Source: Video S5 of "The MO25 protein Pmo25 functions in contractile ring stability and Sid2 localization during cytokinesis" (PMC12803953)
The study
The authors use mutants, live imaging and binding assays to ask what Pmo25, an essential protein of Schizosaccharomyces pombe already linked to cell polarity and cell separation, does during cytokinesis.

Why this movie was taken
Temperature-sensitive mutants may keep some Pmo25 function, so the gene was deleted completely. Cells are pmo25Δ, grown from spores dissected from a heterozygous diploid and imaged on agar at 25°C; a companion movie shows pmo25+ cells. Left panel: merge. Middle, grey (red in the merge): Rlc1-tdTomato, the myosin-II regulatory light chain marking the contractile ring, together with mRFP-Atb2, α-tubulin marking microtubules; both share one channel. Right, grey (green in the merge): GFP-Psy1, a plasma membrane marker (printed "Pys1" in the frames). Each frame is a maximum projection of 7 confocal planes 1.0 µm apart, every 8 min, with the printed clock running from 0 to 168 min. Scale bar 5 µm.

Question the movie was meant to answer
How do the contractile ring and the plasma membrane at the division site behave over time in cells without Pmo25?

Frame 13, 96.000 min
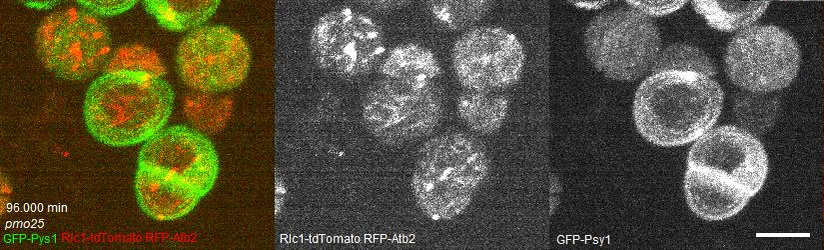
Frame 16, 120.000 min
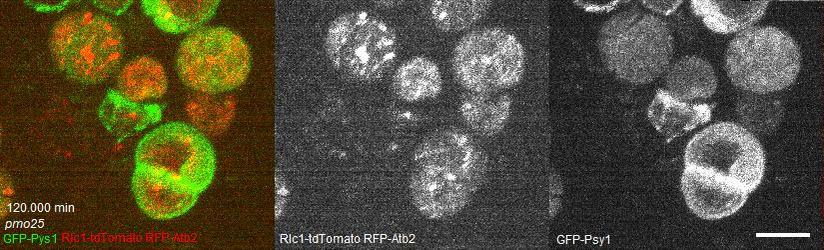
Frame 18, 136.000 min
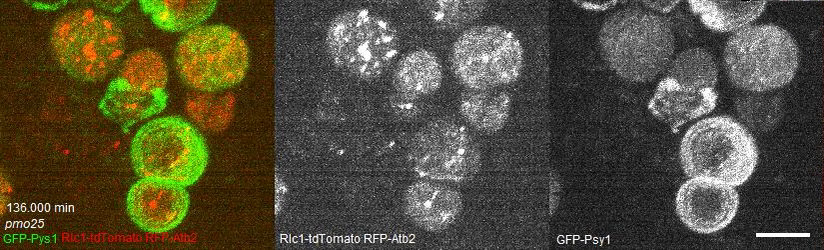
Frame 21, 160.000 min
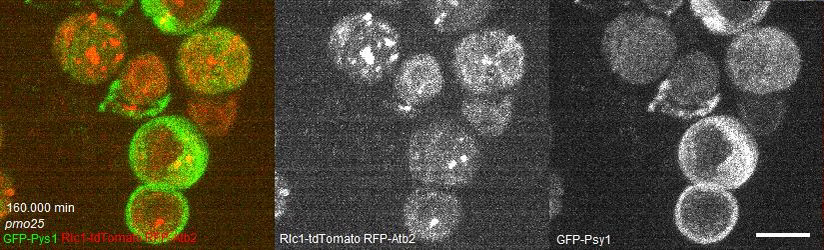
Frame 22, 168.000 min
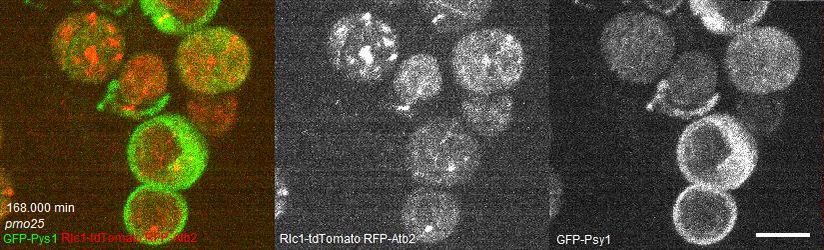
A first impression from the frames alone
A stalled one-sided furrow keeps its shape for over an hour without a ring, with a sharp, angular edge, even through the splitting of the neighbouring septum. Seen: the crescent stops advancing at about 80 min and the ring fragments by 96 min, but the inner edge stays sharp to 168 min. In the last frames the edge looks like two fairly straight facets meeting at a corner, not a smooth arc. It survives the abrupt rounding at 136 min. Inference: a membrane fold held only by a ring should relax, so something stiff, probably partly built septum wall, may hold it. The corner could mark two septum segments that grew separately. If so, Pmo25 loss stops septum advance without removing what was built. A membrane-rich patch or a tilted sheet in projection could look similar.

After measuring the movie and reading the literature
Half-built division fold outlasts its contractile ring
In one yeast cell lacking Pmo25, a one-sided membrane fold stayed in place for 72 minutes after its contractile ring broke up, probably because new wall had already been built beneath it, though the wall itself was not imaged.

The test that would decide the first reader's interpretation, a wall stain or fine z series on this cell, cannot be run from this movie. Wall under the fold is therefore inferred, and everything below rests on one cell in the movie and one in a figure.

The lowest pair in Video S5 has a finished-looking septum between its compartments. The upper compartment then divides again, with its ring nearly face-on. An Rlc1 arc, brightest on the right, moves inward, and a crescent of GFP-Psy1 widens behind it with the ring on its inner edge. That is what a lopsided growing septum looks like from the front.

The ring arc is gone by 96 min and the crescent remains in all 10 frames to 168 min. Its thickness rises from 2.1 µm at 48 min to 2.9 µm at 88 min, then only to 3.2 µm by 128 min. It drops by about 0.4 µm when the neighbouring septum splits at 136 min and then holds at 2.7-2.9 µm. Persistence is right. The stop is nearer 90-100 min than 80 min, red fragments remain enriched on the edge in several frames to 136 min, and the shape was not strictly kept.

The corner is real in the last five frames: two lines beat a circle in 15 of 15 fits from 136 min, while a circle wins in 6 of 6 at 56-64 min. Between 104 and 128 min the result is mixed. I had placed the corner before the separation; that was too strong. Because it becomes secure only as the cell separates, rounding or tilt may have made it. Two separately grown segments are not supported.

A stalled partial septum is the best explanation. Fig 2B shows another pmo25Δ cell side-on, with a one-sided sheet that remains after its ring has become a spot, until lysis. By eye that sheet is longer at 134 than at 128 min, so advance may not always stop at once. The wild-type movie shows only septa that close and separate, all edge-on. A cortical patch, or a tilted septum cut off by the shallow stack, is less likely but not excluded.

Open septa without a ring, and slower septum formation as the ring disassembles, are known in Pxl1, Bgs1 and Cdc15 mutants. A review states that ring forces keep the septum pore circular. What is left as new is one face-on time course in pmo25Δ. Calcofluor with fine z sections, and several more face-on cells, would test both the wall and the corner.

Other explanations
(1) Cortical Psy1 patch (about 8%). For: a projection cannot exclude it. Against: a ring tracked its moving edge for 40 min, and Fig 2B shows a sheet side-on.

(2) Tilted, possibly complete septum cut off by the 7-plane stack (about 10%). For: gives a straight, sharp line; the corner becomes secure exactly when the cell rounds and may tilt. Against: ring and fragments sat on the edge; a focus shift at 120-128 min did not move it.

(3) Ring fragments help hold the edge (about 15% as a contributor, not exclusive). For: red enrichment in several frames to 136 min. Against: none at 160-168 min by the all-controls criterion, while the edge holds.

(4) Dead cell keeping its shape (low). Neighbours turned uniformly green or collapsed; this cell keeps a dark interior, changing red structures, and separates at 136 min.

(5) Corner as a join of two separately grown septum segments (about 10%). No seam or second origin seen; the edge was one arc at 56-64 min. Rounding or tilt at separation explains the timing as well or better.

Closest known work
Nearest opened: PMC4489101 (keyword passages). Open septa without a contractile ring after Bgs1 depletion with pxl1Δ or cdc15-ΔSH3, and after Pxl1 depletion in cdc15-GFP, by calcofluor; in cdc15-ΔSH3 cells with open septa, ring disassembly accompanied slower septum formation. Same: a partial septum outlives its ring and advance slows. Differs: other genes, wall stained. Left as new: the same behaviour in one pmo25Δ cell followed face-on by a membrane marker.

PMC8471060 (review, keyword passages): ring forces maintain circularity of the pore; ingression can continue without F-actin (citing Proctor 2012); early septum depends on ring integrity, later the ring is dispensable. The primary papers were not opened.

PMC12803953 (source, opened): Fig 2B plots a persisting sheet. PMC12132425 (its preprint) and PMC3419747 (ring collapse under stress): search abstracts only.

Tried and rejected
- Corner dated to 104 min from averaged frames: withdrawn after the per-frame test.
- Closed-contour dark area as a time course: failed in many frames.
- Edge fits at 72-88 min: unreliable from focus texture.
- Left rim thinning (about 2.9 to 1.0 µm): confounded by the old septum and focus, so retraction there is neither claimed nor excluded.
- Left inner rim as a negative control for the corner: imperfect, weak V preference in 2 of 4 frames.
- Top-edge cell also has a crescent throughout, but it is cropped and was not counted.
- First red-edge script failed on array size; rerun.

